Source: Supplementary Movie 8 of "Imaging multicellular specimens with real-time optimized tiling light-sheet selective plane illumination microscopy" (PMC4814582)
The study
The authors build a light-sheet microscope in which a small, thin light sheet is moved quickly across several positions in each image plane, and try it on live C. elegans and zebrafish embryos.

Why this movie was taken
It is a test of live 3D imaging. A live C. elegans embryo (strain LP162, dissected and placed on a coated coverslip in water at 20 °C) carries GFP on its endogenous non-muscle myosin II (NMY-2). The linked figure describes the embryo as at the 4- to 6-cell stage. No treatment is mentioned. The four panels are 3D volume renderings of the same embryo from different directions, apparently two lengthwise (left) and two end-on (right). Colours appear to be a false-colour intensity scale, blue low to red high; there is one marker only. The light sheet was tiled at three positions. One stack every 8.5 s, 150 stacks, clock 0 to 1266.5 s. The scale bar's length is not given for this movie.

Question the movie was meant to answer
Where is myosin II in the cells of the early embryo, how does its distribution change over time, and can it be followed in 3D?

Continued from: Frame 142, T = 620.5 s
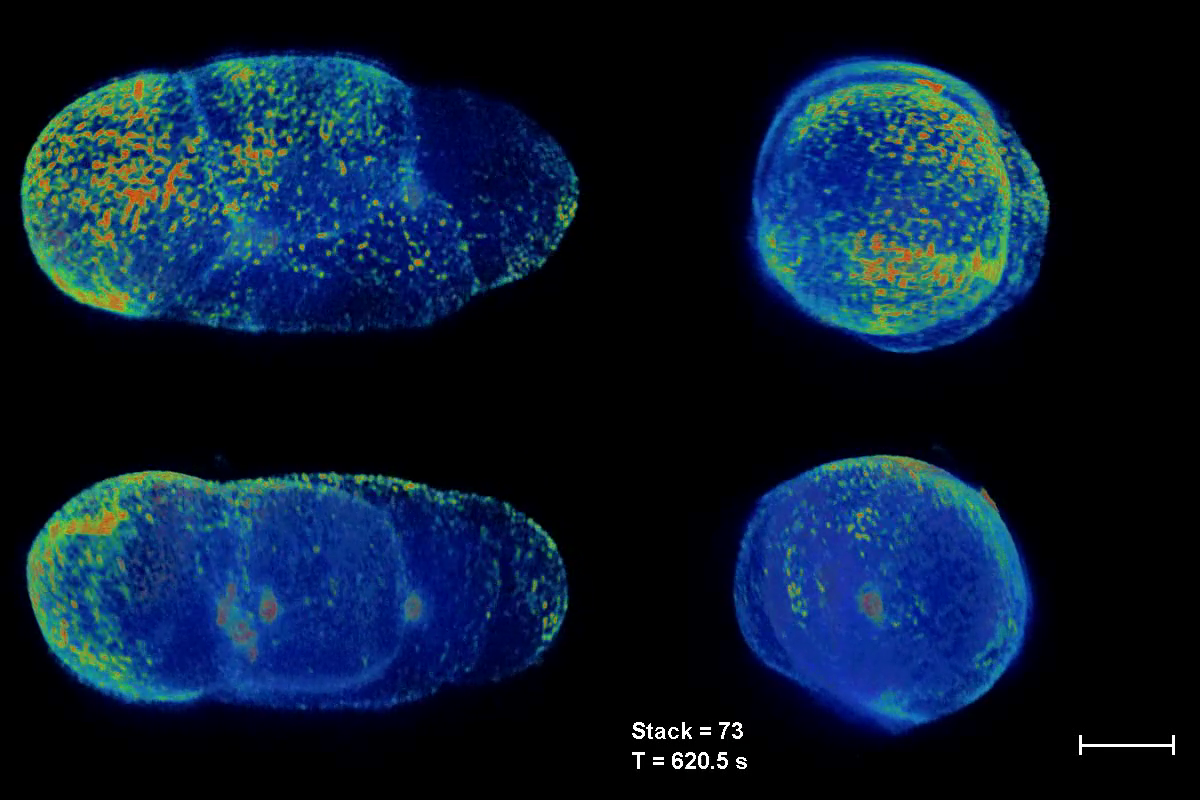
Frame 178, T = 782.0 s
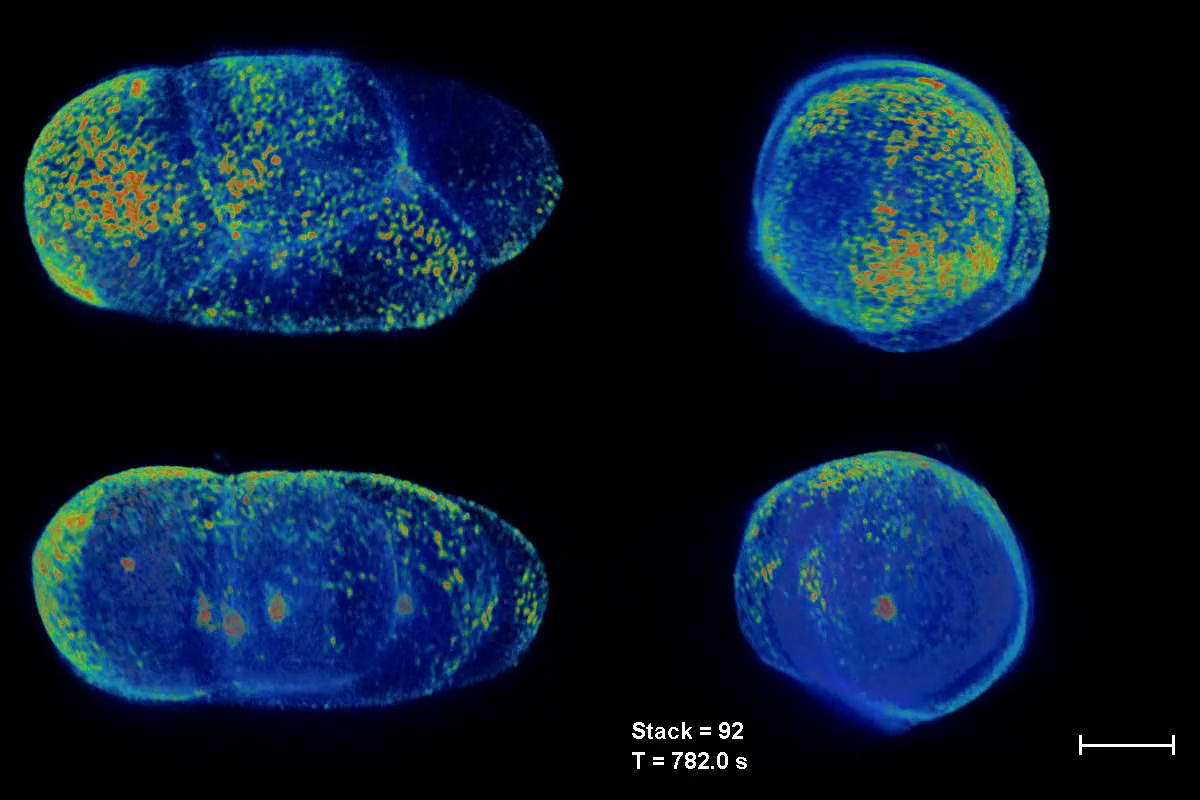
EMS turns its earlier polarity into a posterior cap of cortical myosin. Its foci spread along the ABp side at 646 s, shift toward P2 by 697–722 s, and enlarge into a dense group at the posterior shoulder by 756–782 s, while the middle of its outer face stays nearly clear. This progressive shift suggests cortical flow, though local assembly at one end and loss at the other could add to it. EMS bulges there and the notch with P2 deepens, reversing the earlier spreading; P2's outer end also draws in. Rising cortical tension or rounding before mitosis could explain both. P2 is known to polarize EMS through Wnt signalling, but a role in this cap is a guess.

ABa's mesh condenses into a dense lateral patch by about 671 s that lasts beyond 756 s, then loosens slightly. Its anterior band shifts toward the pole and spreads without indenting, so whether it marks a future furrow stays open. ABp narrows posteriorly, and NMY-2 lines sharpen along its contacts with EMS and P2. No cell has formed a cleavage furrow.

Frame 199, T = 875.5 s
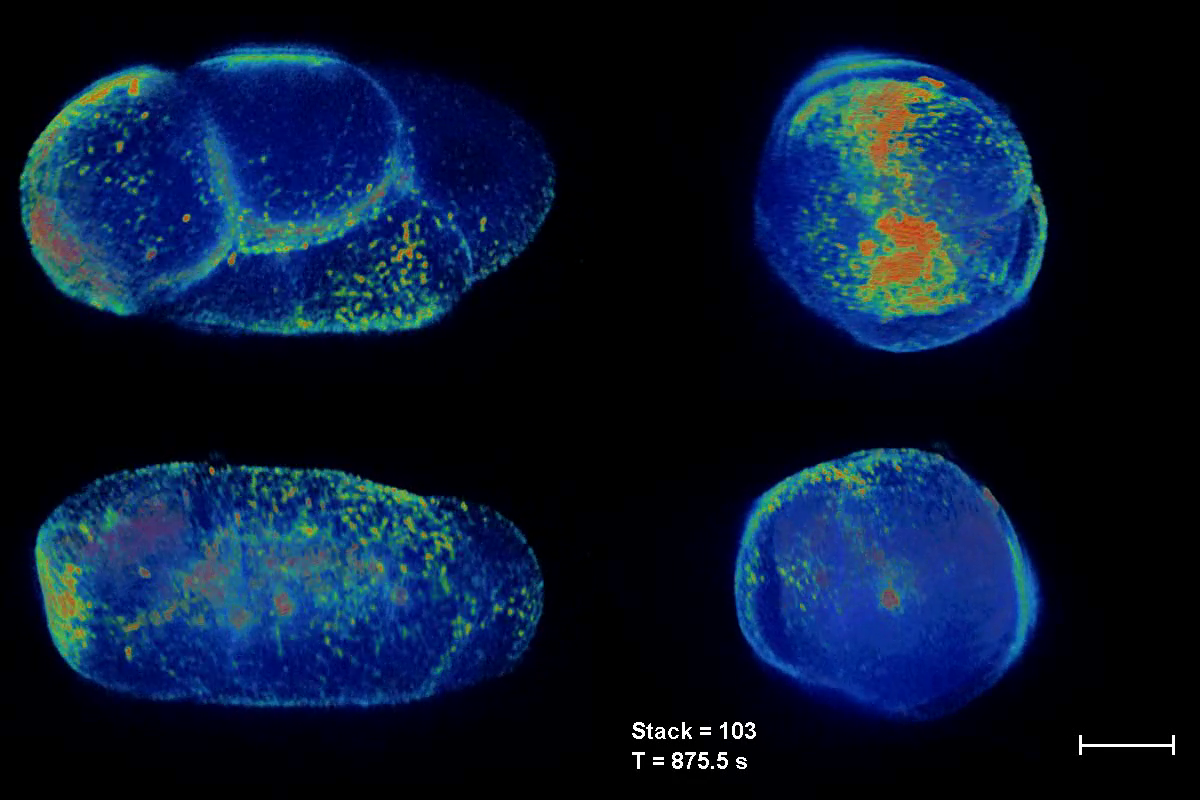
ABa and ABp have entered division together and are assembling equatorial myosin belts. From about 824 s, foci disappear from each cell's lateral face, including ABa's dense patch, and by about 867 s both faces are nearly bare. NMY-2 meanwhile concentrates around each cell's rim: along ABp's outer edge and EMS-facing side, and in ABa as a thick, patchy band across the anterior pole, where a ventral and a dorsal group of foci grow toward each other. That is the pattern expected if the lateral faces are spindle poles and both cells are dividing left–right, as AB daughters are known to do. Polar loss with Rho-driven equatorial recruitment probably explains it. ABp also rounds, as mitotic tension would predict. ABa's anterior end flattens, but no clear cleft has formed.

ABa's cortex is also in organized motion. From about 841 s, foci on the half facing the imaged side stream ventrally along the forming belt, while the opposite half streams dorsally. Such chiral counter-rotating flow is known in dividing AB-lineage cells (PMC7394549).

EMS is not yet dividing; its foci spread widely around 824 s, then retreat to the posterior half. P2 remains sparse, again matching AB's known earlier divisions.

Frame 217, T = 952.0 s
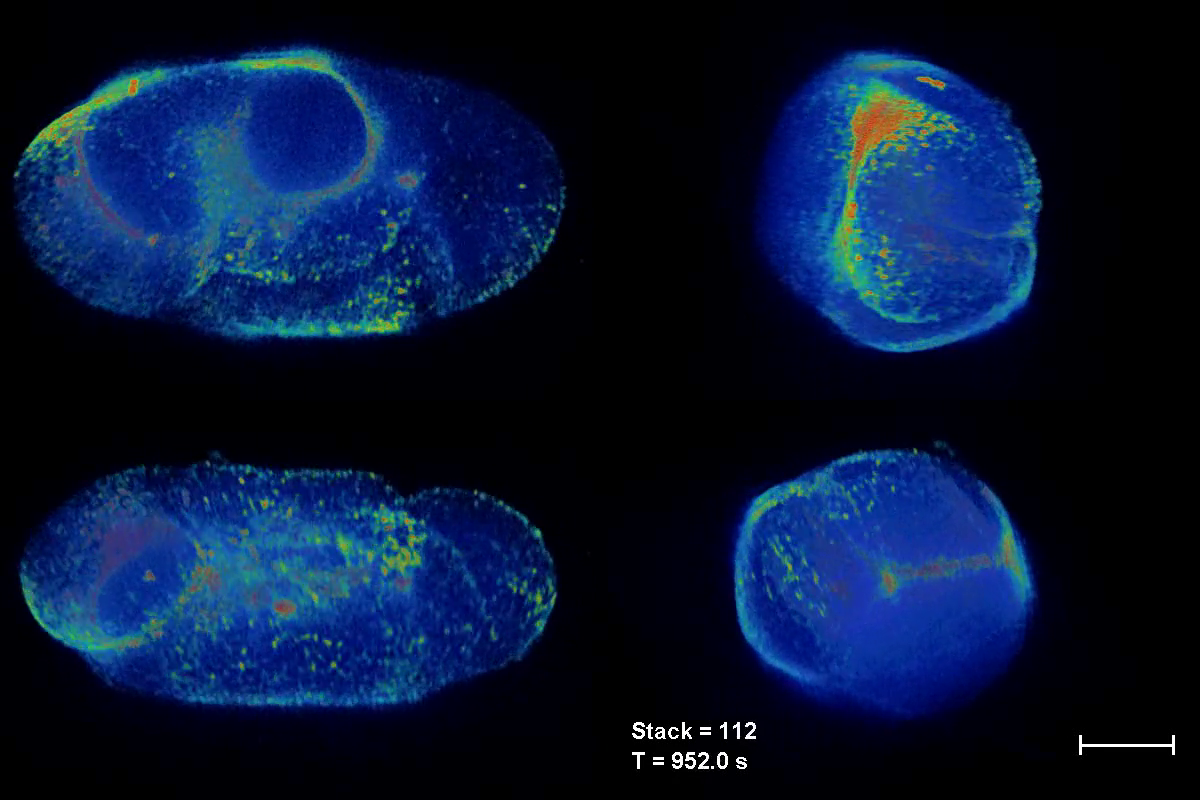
ABa and ABp are now both in cytokinesis, with their equatorial belts tightening into contractile rings. Across ABa's anterior pole, NMY-2 compacts from broad patches into a continuous belt by about 901–909 s and then a narrow line, with one dense patch left at its dorsal end. Its inner edge moves into the cell as an arc. ABp's ring, seen nearly face-on, shrinks to about three-quarters of its width, mostly after 909 s. It stays near the outer edge while the sides facing ABa and EMS move in, leaving a diffuse NMY-2 sheet, so closure is again uneven. End-on, a straight bar appears from about 909 s, probably this ring edge-on, supporting the left–right division.

ABa's two halves keep rotating against each other: until about 935 s the half facing the imaged side moves ventrally and the other half dorsally, each at about 4% of the embryo's length per minute, while the whole belt slides away from the imaged side. Counter-rotating flows of this kind are known in ABa and ABp, where they drive the skew of division (PMC7394549). Here the flow is seen directly; its role in the skew is inferred, since spindles are not labelled.

EMS keeps its posterior cap, although its foci thin by 952 s. P2 stays sparse, and neither cell furrows.

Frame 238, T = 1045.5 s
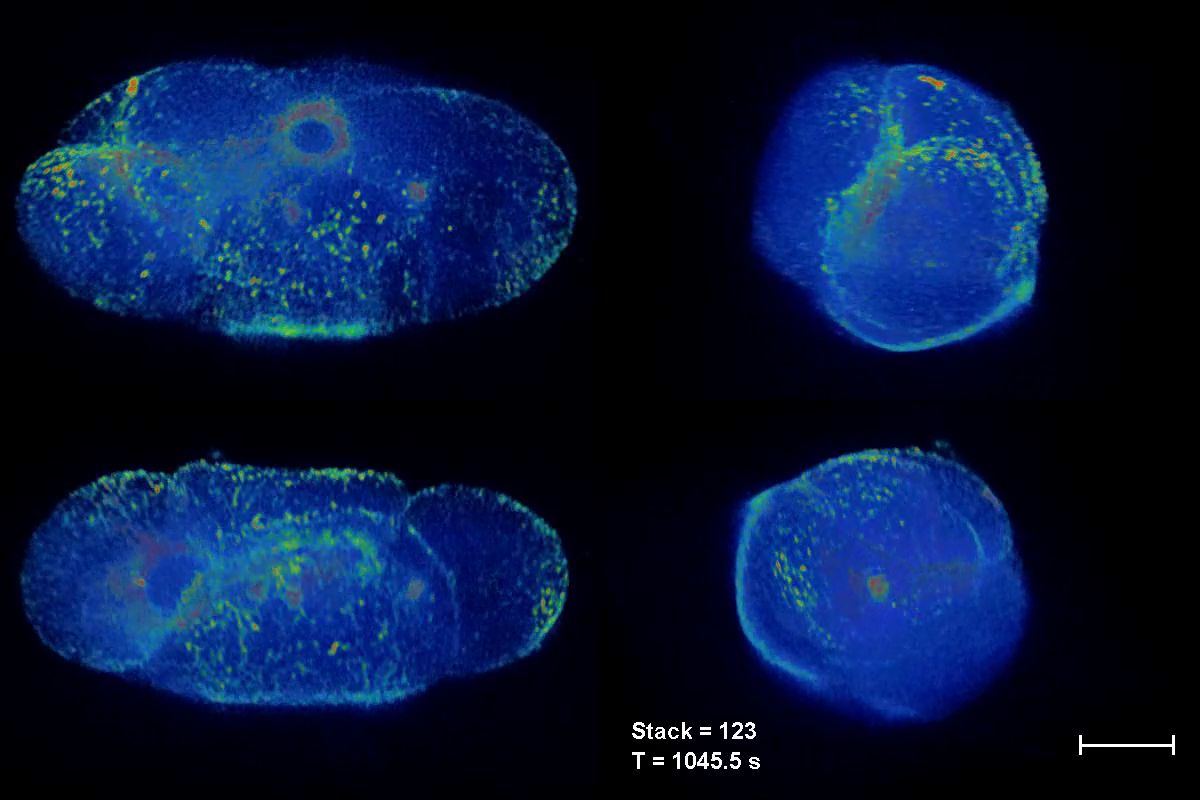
ABa and ABp are both completing the deep part of cytokinesis. ABp's ring opening falls to roughly a third of its width, mostly after 986 s, and its NMY-2 collar pulls away from the outer surface by about 995 s. Furrowing therefore now advances from all sides, as in P1.

ABa's anterior belt sinks into a cleft from about 986 s. Its dense patch breaks up by about 1028 s, and foci spread over the anterior cortex, probably through motor release and renewed cortical assembly. One daughter occupies the anterior pole while the other sits farther back, supporting the skewed division. ABa's ring continues to narrow inside the embryo; neither ring has closed.

EMS loses its posterior cap by about 995 s, and its foci redistribute toward mid-cell, forming a loose arc by 1045.5 s. Flow or polar loss before division could explain this, but no furrow indents. P2 gains foci mainly at its posterior pole.

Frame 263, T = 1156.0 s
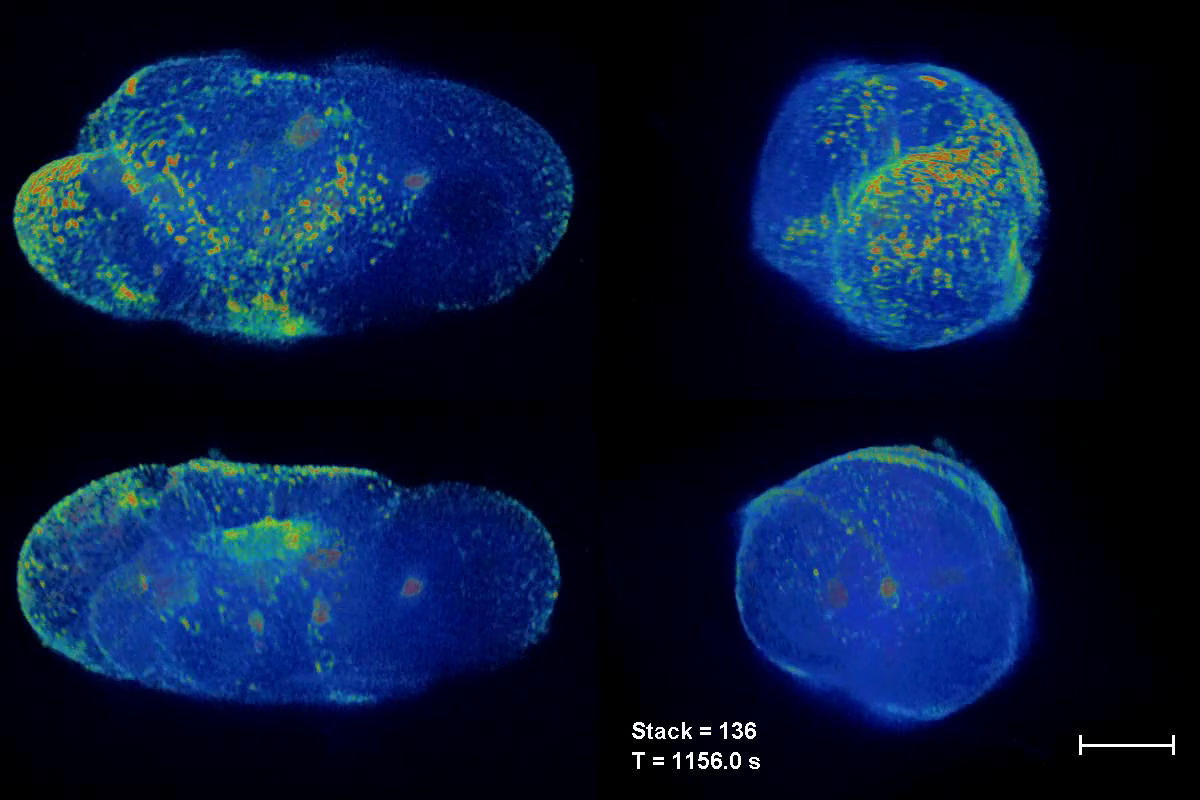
ABa and ABp now end cytokinesis, making six cells. ABp's opening narrows through about 1080 s and is no longer resolved by about 1122 s; ABa's follows much the same course. Each ring leaves a compact NMY-2 deposit, probably at the midbody, although membrane separation cannot be seen.

The AB daughters then rebuild contractile cortex, quickly after about 1105 s. Foci cover the formerly bare lateral faces, enlarging into rows near the ABp daughter's contacts. In the anterior ABa daughter they fuse into a dense crest beside the cleft, probably through renewed Rho pulses and local flow. This repeats the recovery after AB's division, supporting cell-cycle control.

EMS polarizes before it divides. As its loose arc disperses, the posterior half of its ventral face loses about nine-tenths of its foci between about 1054 and 1122 s, and the remaining foci stream anteriorly; P2's foci drift the other way, toward its posterior pole, and fade. In other work EMS shows a posterior-to-anterior cortical flow that depends on Wnt signalling (PMC8484649), which could act here. A new dense patch then builds on EMS's outer (ventral) face from about 1139 s. It may be early furrow recruitment, since EMS normally divides soon after the AB daughters, but without an indentation a pulse is not excluded.

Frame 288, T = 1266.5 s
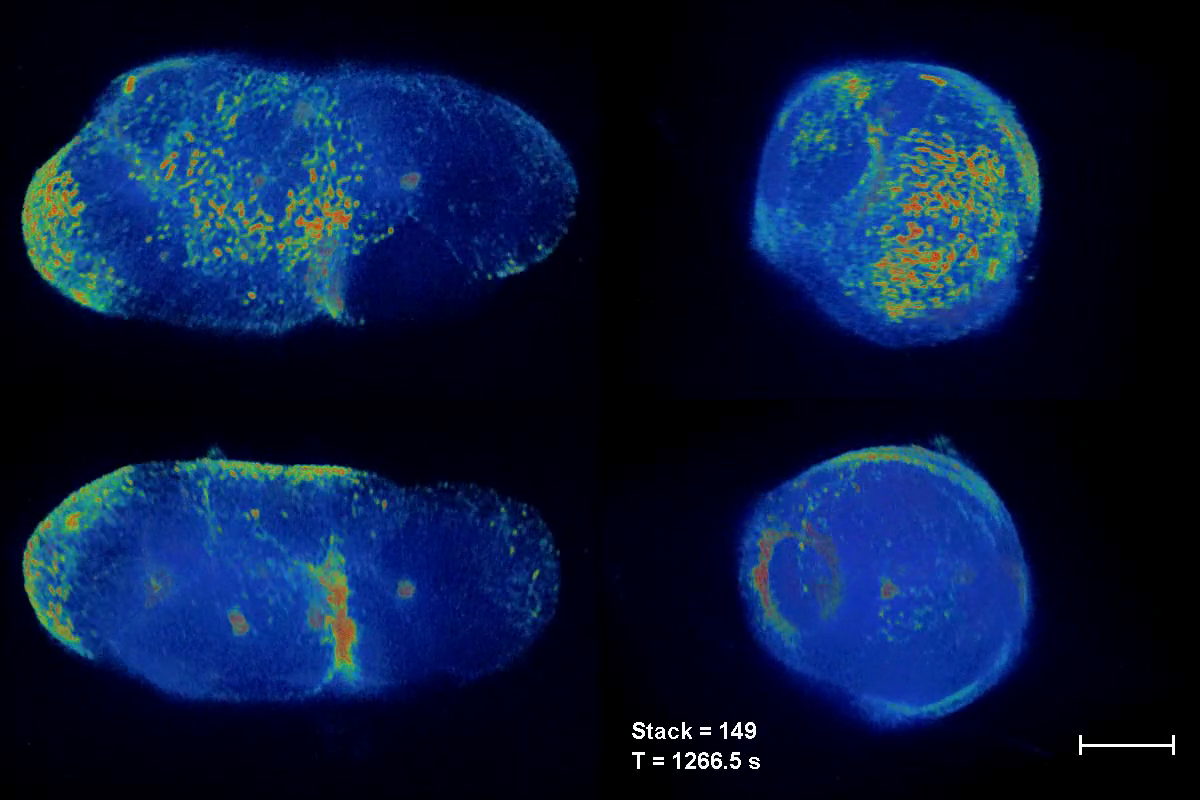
EMS has entered cytokinesis, confirming that its ventral patch was early furrow recruitment. The patch shifts posteriorly from about 1173 s while foci assemble across the cell. By 1190 s they form a beaded belt, and by 1207 s a continuous one, with the patch merging into its end. Foci behind the belt move anteriorly into it until about 1190 s, whereas foci ahead of it fade almost in place, so flow from the posterior side probably adds to local Rho-driven recruitment. The same asymmetry, fast flow on the posterior side and near standstill in front, is known for EMS (PMC8484649).

The belt then tightens: end-on, the ring shrinks to roughly two-thirds of its 1207 s width by 1266.5 s, with most motor on the outer (ventral) side, and a small notch indents there. Its orientation fits the known anterior–posterior division into MS and E. The ring remains open, so the recording ends with six cells and a seventh forming.

The AB daughters stay contractile. Anteriorly, the crest breaks up and large foci spread over the free pole, while cortex nearer the ABp daughters clears. ABp-daughter foci cluster near EMS, then partly loosen. P2 remains sparse, with no furrow.

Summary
Each blastomere's cortex uses NMY-2 in two ways: in scattered pulsing foci between divisions, and in an equatorial ring during cytokinesis. Rho-driven assembly, local disassembly and cortical flow probably move it between these states, though this label shows only the motor. At the start AB was in mid-cytokinesis, with its ring wide open; it closed by about 140 s. P1 gathered a belt by 51 s, furrowed from about 76 s and had no visible opening by about 247 s, leaving ABa, ABp, EMS and P2. As rings closed, cortical foci returned, first in the AB daughters, then in P2 and EMS. The four cells then pulsed without furrowing until about 824 s, while EMS developed a posterior myosin cap. By about 867 s, ABa and ABp had cleared their lateral faces and were forming belts together, with ABa's two halves flowing in opposite directions along its belt; both rings closed by about 1122 s, making six cells. EMS emptied its posterior cortex, formed its own belt by 1207 s and was still constricting at 1266.5 s. Cell identities come from position, size and division order.

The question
The movie answers clearly that NMY-2 lies mainly at the cortex and cell contacts and alternates between foci and rings. Deep compact deposits, probably midbody remnants, persist between divisions (501.5 s). It can be followed in 3D: the end-on view shows AB's ring around its opening at 0 s, the lengthwise and end-on views at 187.0 s show P1's ring, at 952.0 s ABp's ring face-on and edge-on, and at 1266.5 s EMS's belt and ring. The answer is partial for mechanism and amount. Stacks 8.5 s apart follow ring closure and coherent flows across a cell, but cannot reliably separate flow from local turnover in single foci, and intensity is uncalibrated. This is one embryo, without membrane or Rho markers.

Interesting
ABa's two halves move in opposite directions along its belt from about 841 to 935 s, while the belt slides to one side. The counter-flow is clear. Such flow is known in AB-lineage divisions and drives their skew (PMC7394549); its role in this embryo's skew is inferred. Test by changing chiral torque and tracking flow with labelled spindles.

P2 stays sparse in foci while its sister EMS recovers (501.5 s), and ABa is brighter than ABp. P1's daughters are known to carry less cortical NMY-2 than AB's (PMC8484649), but that does not explain either sister difference. Unequal inheritance or regulation could. The pattern is clear; the cause is uncertain. Test with calibrated NMY-2 levels, a Rho sensor and PAR mutants.

EMS concentrates foci near P2 at about 697–782 s, loses this cap by about 995 s, and then, from about 1054 s, empties its posterior cortex as foci stream anteriorly. Wnt signalling is known to control posterior-to-anterior flow in dividing EMS (PMC8484649), so it probably acts in the later step; a P2 role in the earlier cap is a guess. Test by removing P2, or with Wnt or Src pathway mutants, while tracking the cap and the flow.

AB's, P1's and ABp's rings close unevenly; AB's free dorsal edge moves in furthest. In AB, contact with P1 is known to be required (PMC10709429). Whether contact or uneven motor recruitment acts in P1 and ABp is open. Test by comparing isolated cells with cells in contact, and by locally ablating the thick side of the ring.

